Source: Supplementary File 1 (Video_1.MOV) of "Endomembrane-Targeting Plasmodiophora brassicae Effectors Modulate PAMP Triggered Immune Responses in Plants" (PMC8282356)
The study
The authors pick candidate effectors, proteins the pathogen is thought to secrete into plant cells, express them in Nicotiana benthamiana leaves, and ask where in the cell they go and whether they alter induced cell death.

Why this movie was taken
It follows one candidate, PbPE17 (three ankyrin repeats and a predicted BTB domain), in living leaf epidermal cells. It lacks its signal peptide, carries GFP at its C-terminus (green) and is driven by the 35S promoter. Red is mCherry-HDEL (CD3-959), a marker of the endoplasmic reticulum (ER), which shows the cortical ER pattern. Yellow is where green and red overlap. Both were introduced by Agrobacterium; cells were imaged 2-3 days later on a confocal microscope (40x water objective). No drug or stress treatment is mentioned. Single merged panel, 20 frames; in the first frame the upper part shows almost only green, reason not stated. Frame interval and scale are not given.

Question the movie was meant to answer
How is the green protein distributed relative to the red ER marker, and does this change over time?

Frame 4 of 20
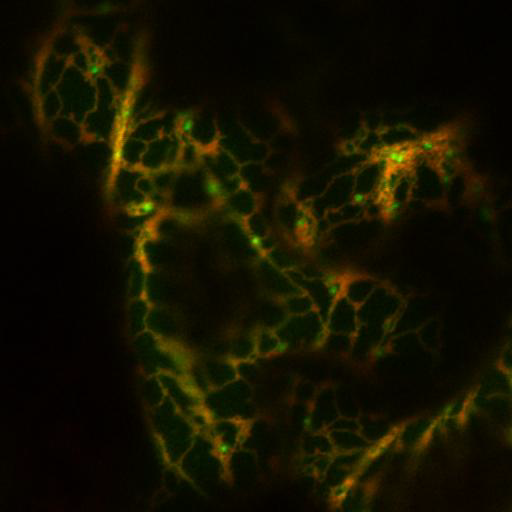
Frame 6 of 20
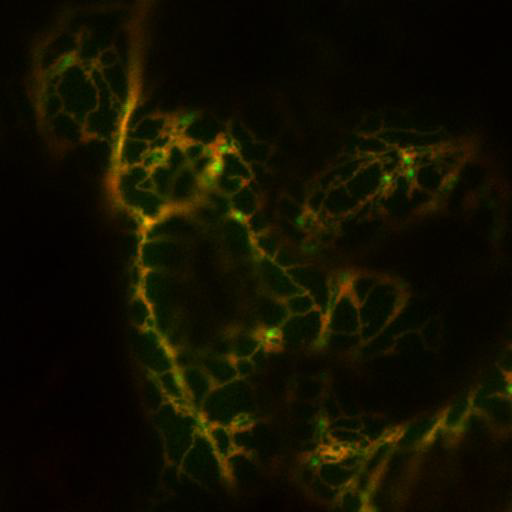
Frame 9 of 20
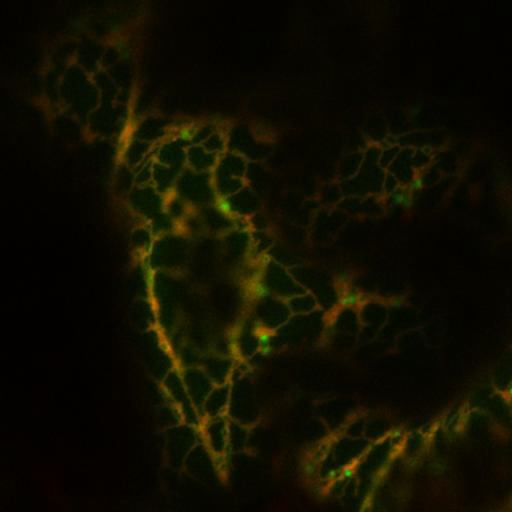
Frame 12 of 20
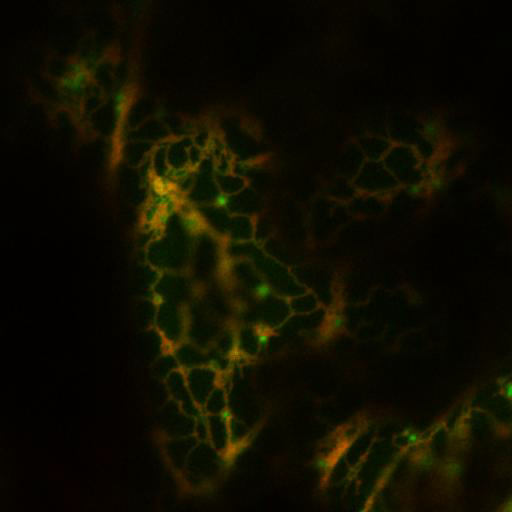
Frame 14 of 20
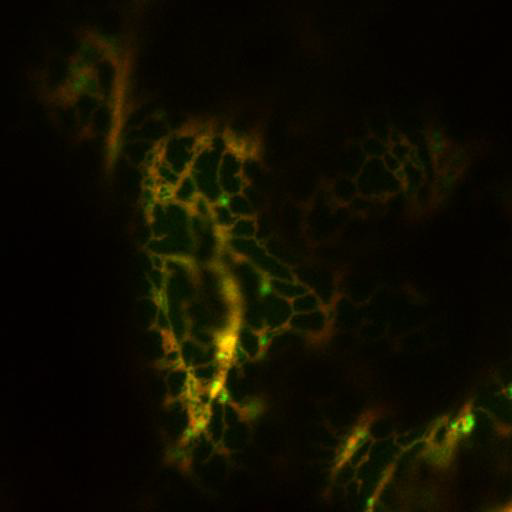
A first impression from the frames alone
One body probably slides along the ER, parks for several frames, then may leave in the opposite direction. The notes treat the body on the diagonal strand (frames 3-6), the lingering body at its upper end (7-9) and the upper held body (9-14) separately. In the close-ups these positions form one ordered path. A compact PbPE17-GFP body moves up the strand in shrinking steps, settles by about frame 10 and hardly moves to frame 14. In frame 15 a similar body lies lower down, back toward where it came from. If this is one object, an organelle that can be carried along the ER/actin path became captured for a while and was then released. This fits Golgi stop-and-go better than a fixed aggregate. Identity between frames is inferred, because the interval is unknown and neighbouring bodies could be swapped.

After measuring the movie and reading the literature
One green dot travels, then parks; departure unproven
In a leaf cell making a clubroot protein, one of nine trackable green dots travels along the cell's membrane network and then sits still for five frames, as plant Golgi bodies are known to do; its supposed later departure cannot be told from a swap with another dot.

Plant Golgi stacks are small separate bodies that move over the cortical ER and alternate between runs and pauses. The reader proposed that one PbPE17-GFP body slowed, docked and left the way it came. What could not be tested comes first: there is no Golgi or actin marker in this movie, no drug, no scale or interval, and no effector-free movie. Cause, capture and effector dependence are therefore open.

Seen: one body, 1 of 9 linked for four or more frames, travels and then parks. Its fitted track runs from frame 2 to 14. At all 12 links the next-nearest spot is at least 46 px away, against steps of 0.8-26 px. Redrawn data never gave such a chain in 2000 draws. Nearby ER shifts 0-3 px over frames 2-10, so the body moves over it. It then moves under 2 px per frame for four steps, on what looks like a tubule junction.

Not supported: shrinking steps. Travel is jerky and the stop abrupt (p=0.29 before the stop). Not supported: departure. The frame-15 candidate lies 44 px away, where a random position would find some spot 59% of the time, and it is dimmer and broader. Two other parked bodies make their largest steps at the same moment, only 5-6 px, and a bright strand moves in. Replacement, dragging and release all remain. The next frame is unusable: frame 16 copies frame 2, and frame 1 copies frame 10, over the lower field.

Video 2 gives mixed support. Parked Golgi-marker dots are real, 9 of 27 tracks against at most 3 in shuffled data. Travel then park appears in 1 of 27, no better than shuffled. Green contrast sits on 96% of marker detections, but only 53% of green maxima lie near a marker dot, so Golgi identity here is likely, not shown. Fig. 3 makes the same assignment with static images, and Fig. 10 repeats it. In the text read, the paper reports no PbPE17 trajectory or interval.

The behaviour is known. Golgi stacks in this tissue are already scored as runs and pauses, with organelles pausing far more than running; ER attachment and actin-based motion are established. A short pause needs no capture mechanism and no effector effect.

Verdict: one well-tracked example of probable ordinary Golgi stop-and-go, with an unsupported ending. The duplicated frames are a useful warning to anyone measuring dynamics from this file.

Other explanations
1) Different bodies in successive positions, f2-f14: about 0.10, most likely at f4-f5; against it 12 of 12 links without a competitor within 46 px and 0 of 2000 null chains.
2) At f15 a different body appears and the first leaves the focal plane: about 0.55. For: chance-level distance (0.59), dimmer, broader, lower ratio. Against: nearest candidate, old site empty.
3) Same body at f15 but dragged with ER and strand rather than released: about 0.25 (part of the 0.45 same-body case). For: poor ER match at the site (0.35), a bright strand arrives, and the 2 other parked bodies make their largest steps then (5.5 and 6.1 px). Against: those steps are far smaller than 44 px and the measured ER shift near them is only 0-3 px.
4) Whole-field drift or focus makes the path: below 0.03; nearby ER shifts 0-3 px over f2-f10.
5) Not Golgi (ER-derived body or aggregate carried by streaming): about 0.12. A permanently fixed aggregate is excluded by the travel; a carried one is not.

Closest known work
PMC13680970 (passages read) is nearest: Golgi stacks and other organelles in N. benthamiana leaf epidermis scored as runs and pauses; organelles average 2-7% of time in linear motion and 50-60% wiggling. Same: cell type and alternation of run and pause. Differs: many calibrated tracks, no effector. PMC5853478 (passages read): Golgi attached to ER move on actin; exit site and Golgi move with or over the ER; optical trapping in Arabidopsis. It cites Nebenfuhr 1999 'Stop-and-go movements of plant Golgi stacks are mediated by the acto-myosin system' (PMC59480 tried, not available; title only). PMC8514473 (passages read): Golgi 0.72 um/s in tobacco controls; not comparable without calibration. PMC4033215 (passages read): latrunculin stops Golgi; ER anchor sites proposed. PMC9585722 (passages read): physical ER-Golgi link. Left as new: only that one effector-labelled dot shows it; no new behaviour.

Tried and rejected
Slowing before docking: not significant. Travel as ER or field drift: rejected f2-f10. Random linking: rejected f2-f14, not rejected for f15. Travel-then-park in Video 2: 1 of 27, no better than shuffled, so my first reading of individual mixed tracks in a check as a repeat is withdrawn. The 16-step near-still spot in Video 2 (steps 0-1 px) could be debris. Wide-search ER match f14-15 gave (43,9) px at 0.77, sideways to the body's step, treated as false; another match at f13-14 gave (11,-13) at 0.47, also unreliable. A synthetic shift was recovered exactly, so the method works when the pattern persists. Cell sharpness shows no trend, which does not exclude one body leaving focus.

